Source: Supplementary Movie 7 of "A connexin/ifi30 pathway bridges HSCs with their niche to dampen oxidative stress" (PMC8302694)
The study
The authors use living zebrafish embryos to ask how blood stem and progenitor cells and the cells around them in the caudal hematopoietic tissue (CHT, a blood-forming region of the tail) deal with reactive oxygen species, and whether connexin channels (gap junctions) between cells matter. One tool is heptanol, a drug that blocks gap junctions.

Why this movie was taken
It belongs to a set of control movies that check heptanol at different doses on the cardiovascular system. It shows the CHT region of the tail of one globin:GFP embryo at 48 hours post fertilization, treated with 1 mM heptanol, a higher dose than the 50 µM used in the main experiments. Green is GFP in erythrocytes (red blood cells). Single panel, single channel, time-lapse. The frame interval and total duration are not stated and no clock is printed. The scale bar is labelled only "200 pixel"; its length in µm is not given.

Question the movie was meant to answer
What do the GFP-labelled blood cells in the tail do over time in an embryo given this dose of heptanol?

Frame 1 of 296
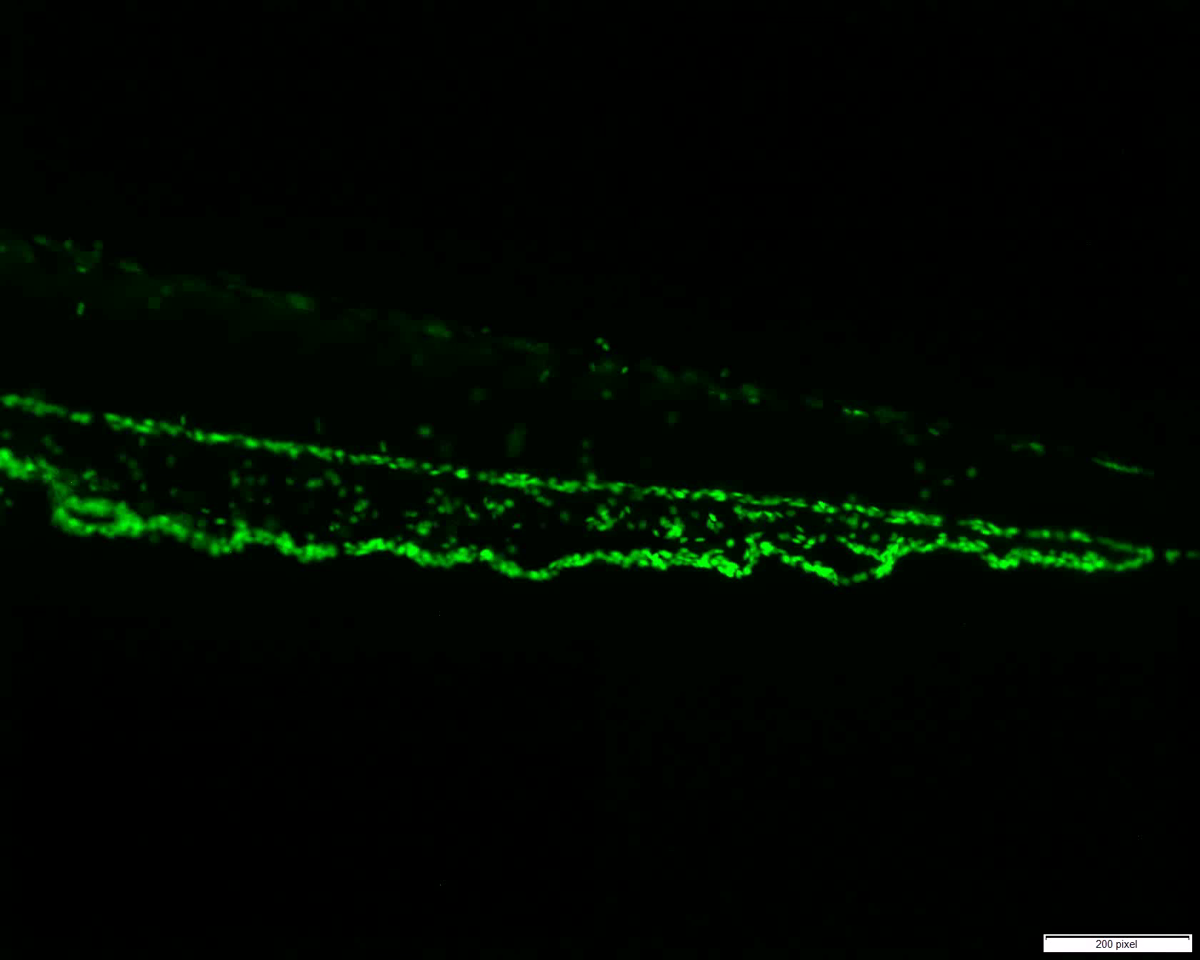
The tail circulation is a closed loop driven by a heart outside the field, and the GFP-labelled erythrocytes trace its path. They line up in the caudal artery beneath the unlabelled notochord, and near the tail tip this file meets the thicker, scalloped file in the ventral caudal vein. Between the two, scattered cells occupy the channels of the venous plexus that forms the CHT, where blood stem and progenitor cells lodge. Sparse, dimmer cells mark the dorsal longitudinal vessel and a few intersegmental vessels crossing the trunk. At 48 hours these are mostly primitive, nucleated red cells. Normally each heartbeat pushes them tailward through the artery, and they return headward through the plexus and vein.

Cardiac muscle cells pass excitation to one another through connexin channels, so a gap-junction blocker could weaken or stop the pump. At 1 mM, heptanol may also act on other membrane channels. The movie therefore tests whether this dose disturbs circulation, with red cell movement as the readout.

For now, the vessels are well filled, and many erythrocytes appear as separate ovals even in the artery. Fast flow would tend to smear them, so they are possibly slow or stationary, but a short exposure could look the same; one frame cannot establish motion.

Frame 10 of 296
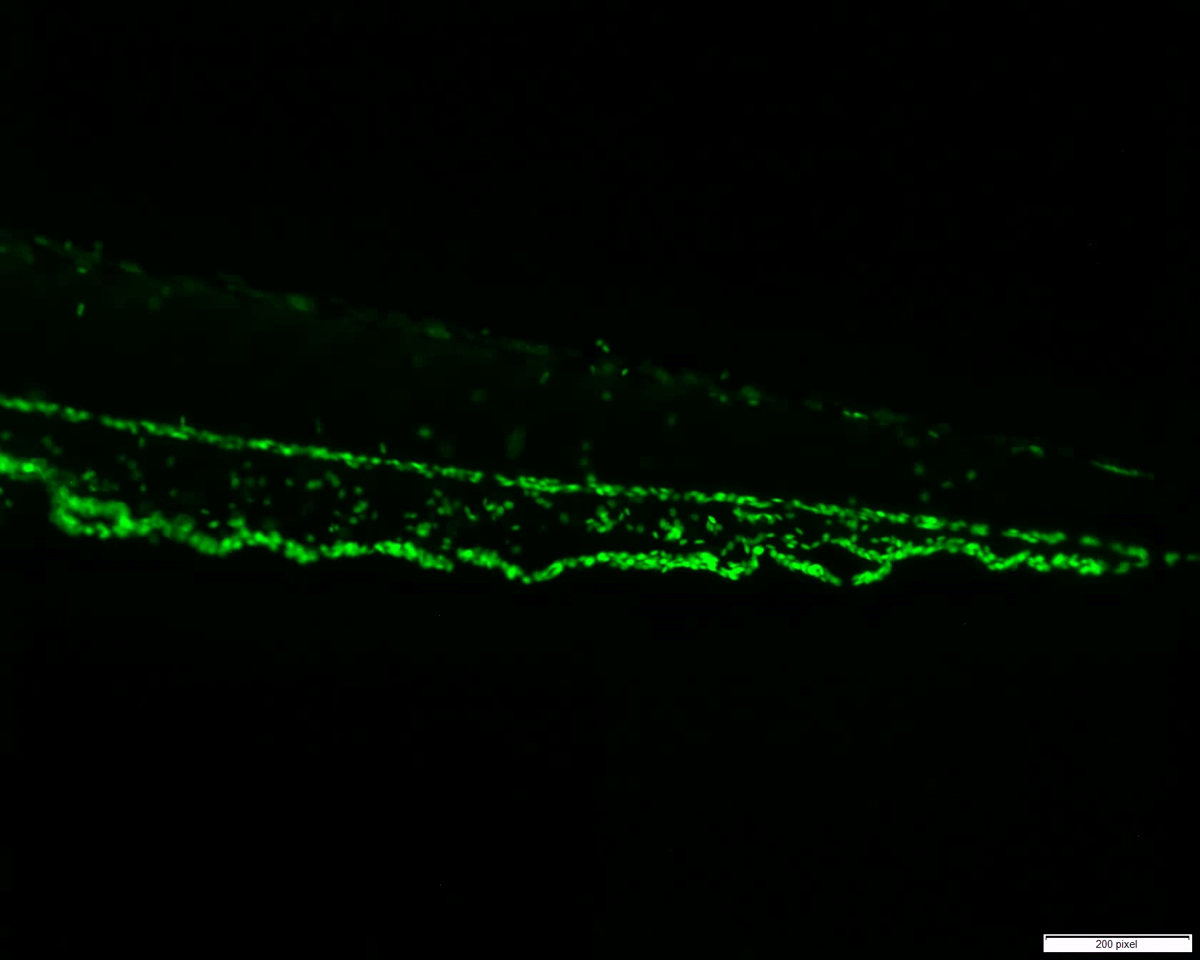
Blood is still moving around the main loop in its normal direction. A gap in the file of erythrocytes in the distal caudal artery slides tailward by about four cell lengths, and the files farther upstream move at almost the same pace, a little over half a cell length per frame. In the caudal vein, a break opens at the bottom of one scallop and edges headward, and cells thin out just after the turn at the tail tip. This fits blood leaving the tail by its usual route.

The first three frames are the same image repeated, so the apparent hold at the start is not a pause in flow. Once cells move, they move evenly. A residual heartbeat probably supplies the pressure, though recoil of vessel walls after a weakened or stopped beat could also drive a small shift.

Many erythrocytes in the plexus, and those in the intersegmental and dorsal vessels, keep their places, so these side routes probably receive little driving pressure, or the cells are lodged there. Earlier I allowed that the arterial cells might be stationary; they are moving, but without a frame interval their speed cannot be called abnormal.

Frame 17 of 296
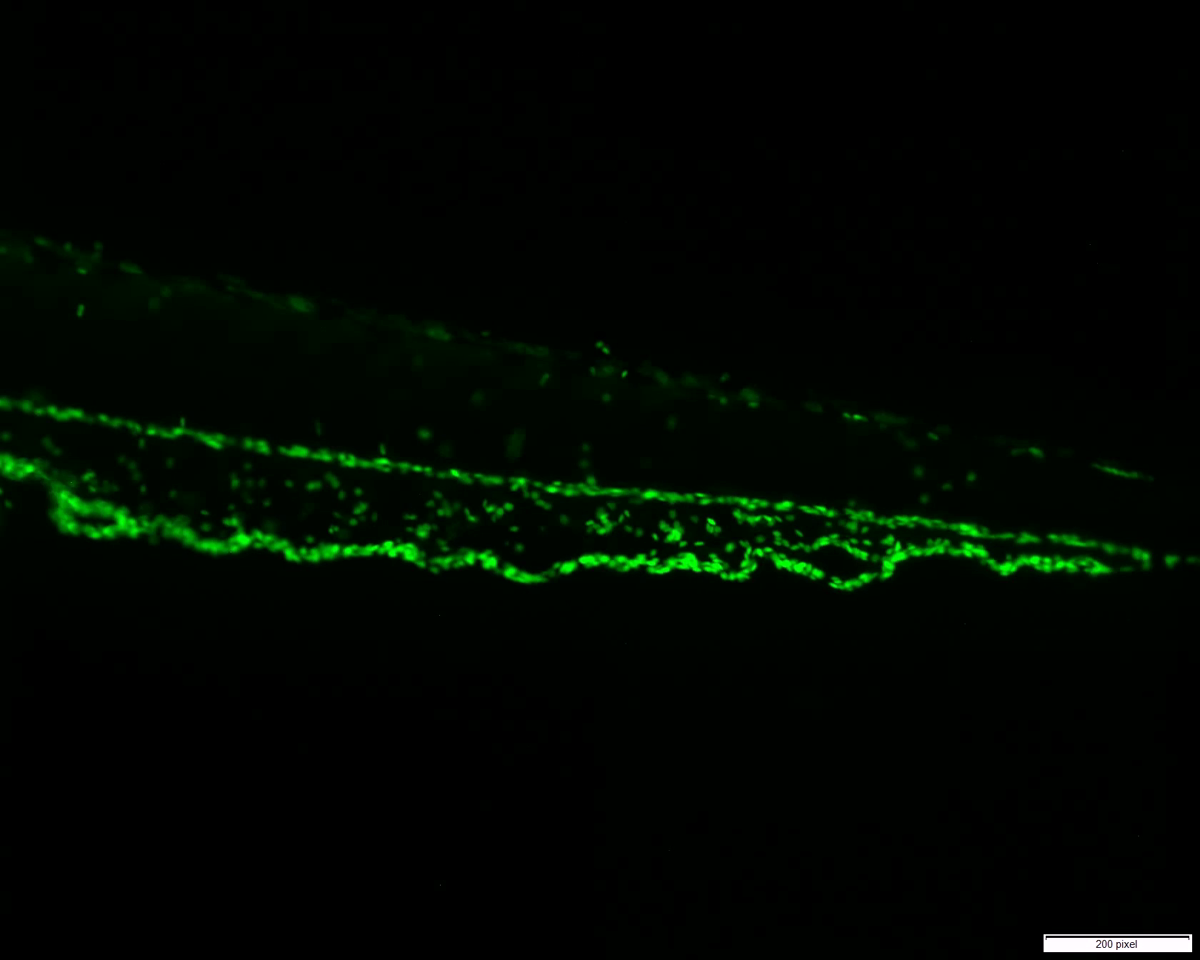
The embryo still perfuses the main loop, and the flow is an even creep with no visible pulse. Erythrocytes in the whole length of the caudal artery advance tailward together by four to five cell lengths, each new image adding a little over half a cell length. The apparent jump and hold early in the interval come from a skip followed by three identical frames; the jump is three ordinary steps long, so the circulation itself neither surges nor stops.

In the caudal vein, cells on the tailward side of the scallop move headward and close the break at its bottom, so blood is still draining toward the heart. Erythrocytes remain sparse just past the turn at the tail tip.

Steady forward motion needs a lasting pressure difference, which a weak or strongly damped heartbeat could supply; relaxing vessel walls are not yet excluded.

Most plexus cells, and those in the intersegmental and dorsal vessels, stay in place. Pressure is probably spent along the artery-to-vein path, leaving too little to move cells through these side routes. Whether heptanol caused this cannot be judged without an untreated comparison.

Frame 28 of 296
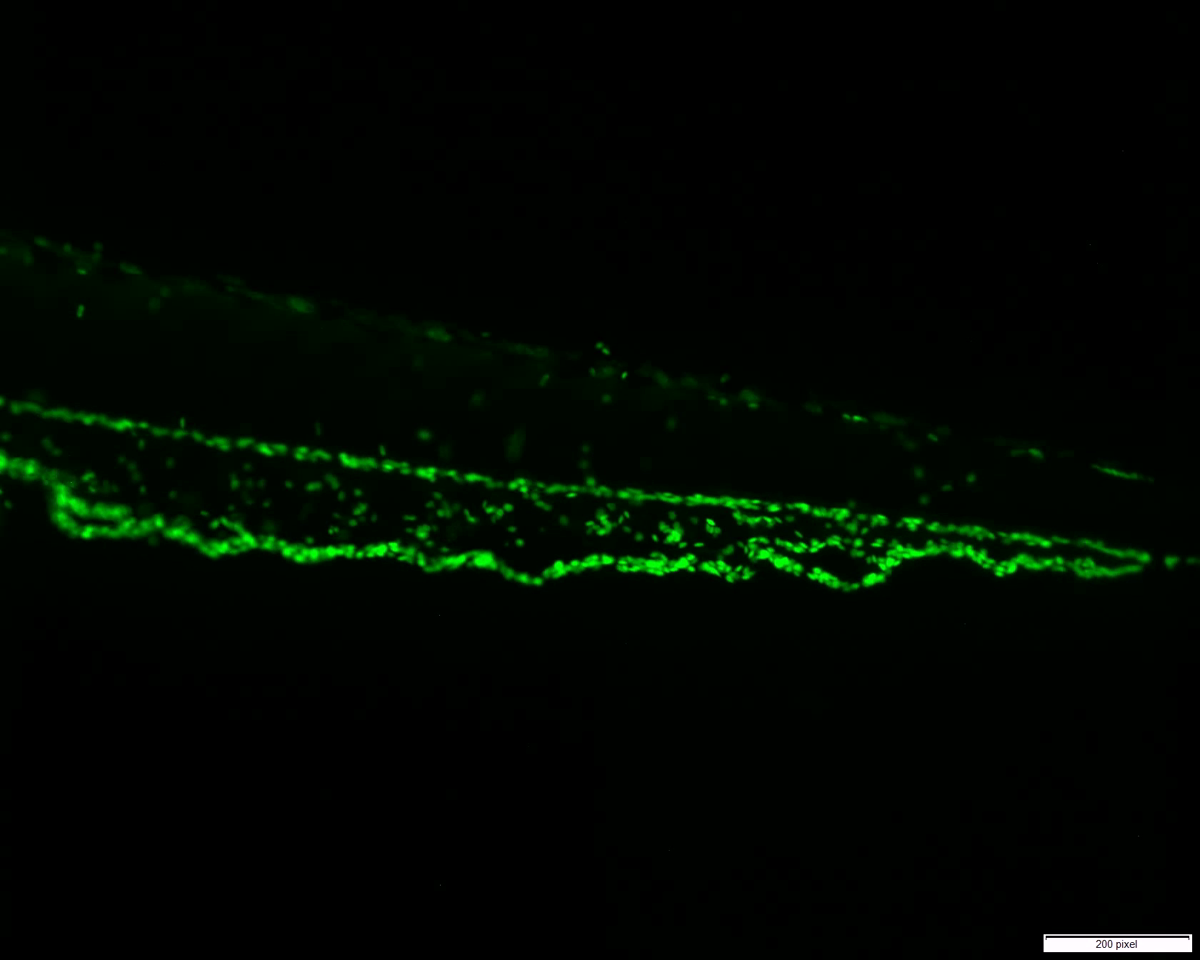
The embryo is still completing the artery-to-vein circuit, and erythrocytes are now carried around the turn at the tail tip. The sparse stretch just past the turn shortens, then fills, leaving a nearly continuous file from distal artery into vein. Red cells delivered by the artery are therefore replacing those that drained headward.

Arterial cells advance six to seven cell lengths at the same even pace as before, in every part of the vessel. Flow that keeps its speed this long is hard to explain by one recoil of the vessel walls, which should die away, so a pump is probably still working, although its beats do not show in the motion.

One plexus channel, the upper arm of the loop beside the deep venous scallop, also carries flow: its cells move headward and its tailward part thins out. Many scattered plexus cells nearby, and those in the intersegmental and dorsal vessels, stay put. Perfusion probably follows a few low-resistance, connected channels, while other cells are lodged or sit in channels with little pressure difference.

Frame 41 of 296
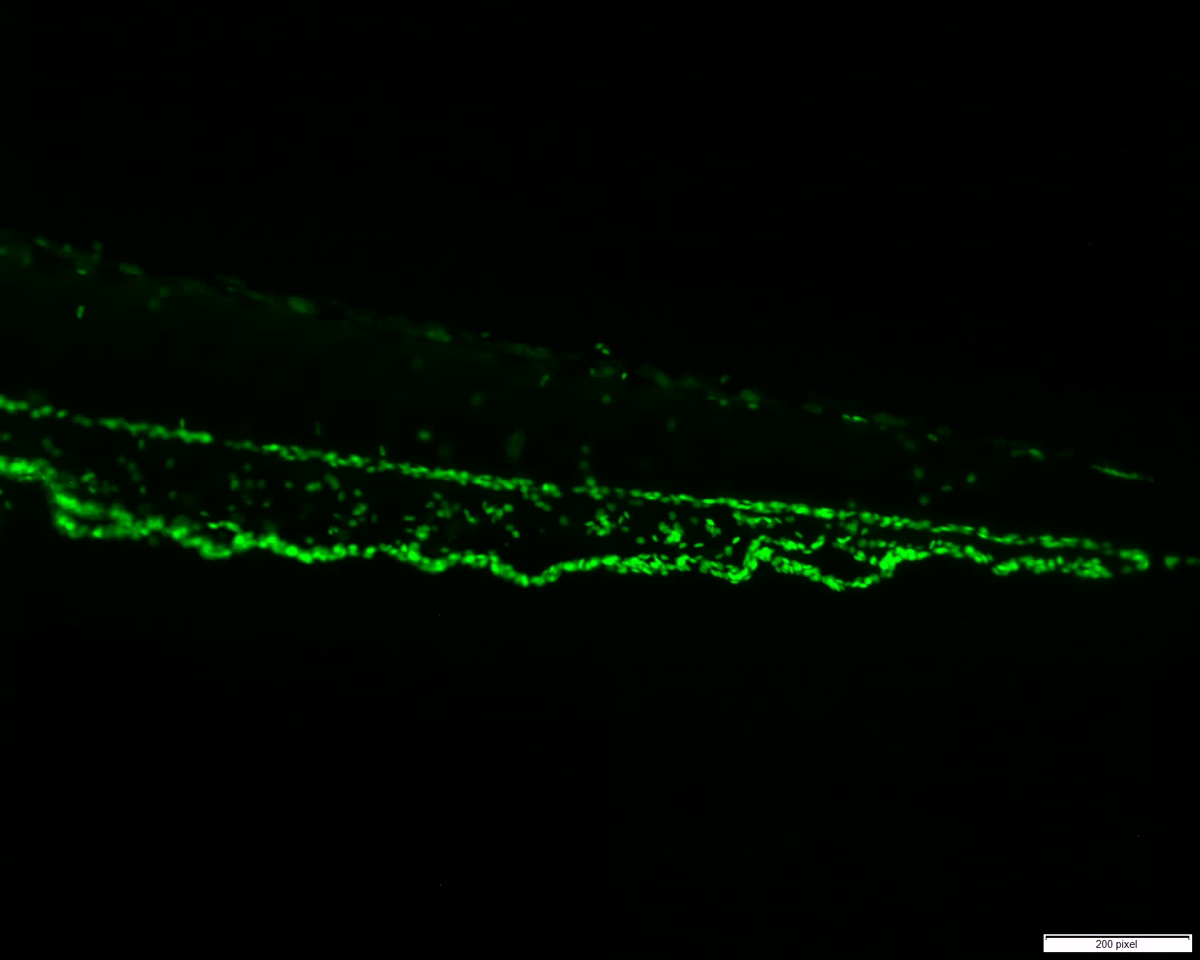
Blood keeps its pace around the tail loop, about 0.6 of a cell length per frame, but the arterial file of erythrocytes is becoming less even. Its nearly continuous line has opened into clusters separated by short gaps, in both the proximal and middle caudal artery, and the proximal gap travels tailward with the cells. Fewer red cells may be entering from upstream, or cells may be bunching with plasma between them. Because the speed has not dropped, the gaps themselves are not a sign that pumping is failing.

In the caudal vein, the sparse stretch just past the turn reopens, as a stretch with few cells passes round from the artery. Venous cells drift headward continuously and more slowly than arterial ones, which fits the same blood spreading into a wider bed. They are densest where the tailward limb of the deep scallop meets the upper channel, and both routes still carry cells headward.

Most other plexus cells and those in the intersegmental and dorsal vessels keep their places, strengthening the view that side routes are poorly perfused.

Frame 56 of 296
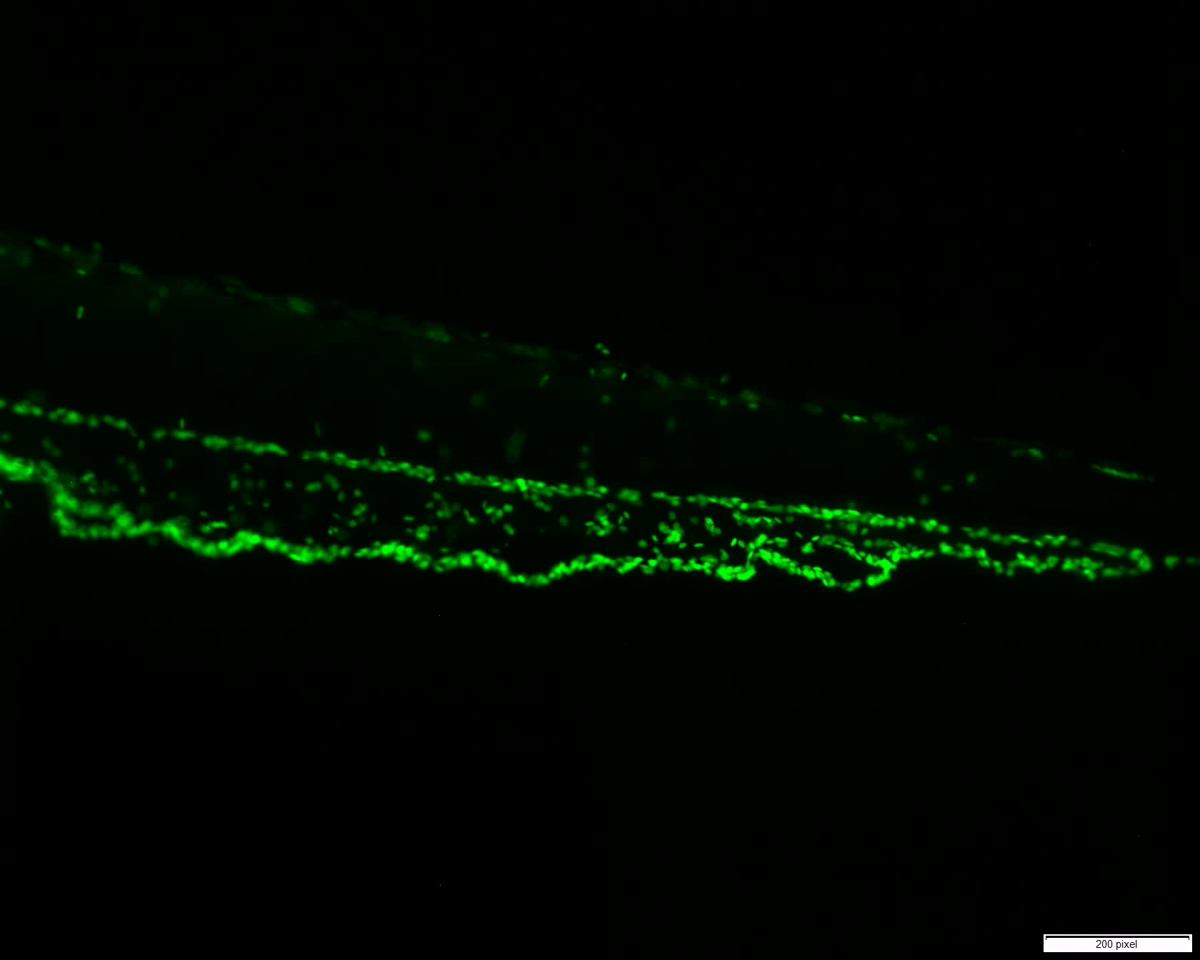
The embryo is still carrying red cells tailward, now as separate trains with plasma between them. In the mid caudal artery one gap can be followed from just upstream of an intersegmental vessel's mouth to well past it, roughly seven to eight cell lengths, and a more proximal gap keeps pace. The cells move evenly throughout, without pausing or reversing, so the interval shows sustained flow but no visible beat.

Because clusters and gaps travel together, the clusters are not stuck to the wall. The most proximal gap also widens as it moves, so cells are probably separating in slow flow, or fewer are entering from upstream.

The artery refills the sparse stretch past the tail-tip turn. Venous cells continue to rearrange around the deep scallop, where the upper channel thins near its headward junction. Cells in the intersegmental vessel stay put as arterial blood passes its mouth, direct support for poor side-branch perfusion. In the study's recording at 50 µM, of a tail with a matching vessel pattern, red cells do pass through about ten intersegmental vessels. Most scattered plexus cells here also hold their places.

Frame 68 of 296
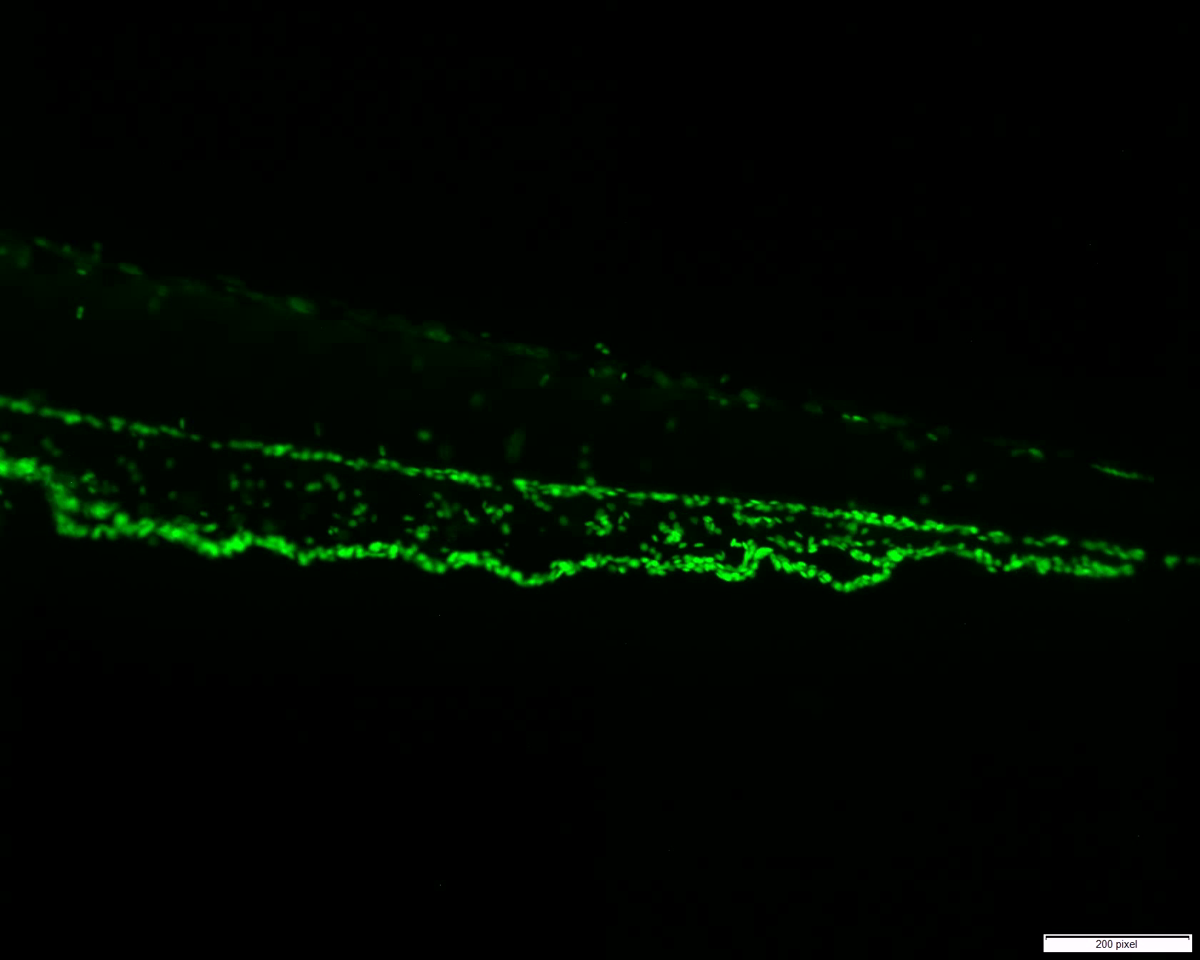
The heart is probably still supplying red cells to the tail. Behind the most proximal gap, erythrocytes continue to enter the caudal artery, though the proximal file is less densely packed than at the start. The three gaps followed earlier move tailward together by about six to seven cell lengths at a steady pace, without reversing. The pace is now roughly a tenth below that of the opening frames, a change too small to separate from ordinary variation. Two of the gaps narrow while the most distal stays about as wide, so cells and plasma are redistributing as they travel.

Venous return continues too. A break in the proximal caudal vein drifts headward and closes late, as cells arriving from behind fill it. At the tail tip, the turn itself empties as its cells pass into the vein.

Cells in the intersegmental and dorsal vessels, and most scattered plexus cells, still hold their places. Circulation therefore persists at this dose, though whether it is slowed compared with an untreated embryo remains unknown.

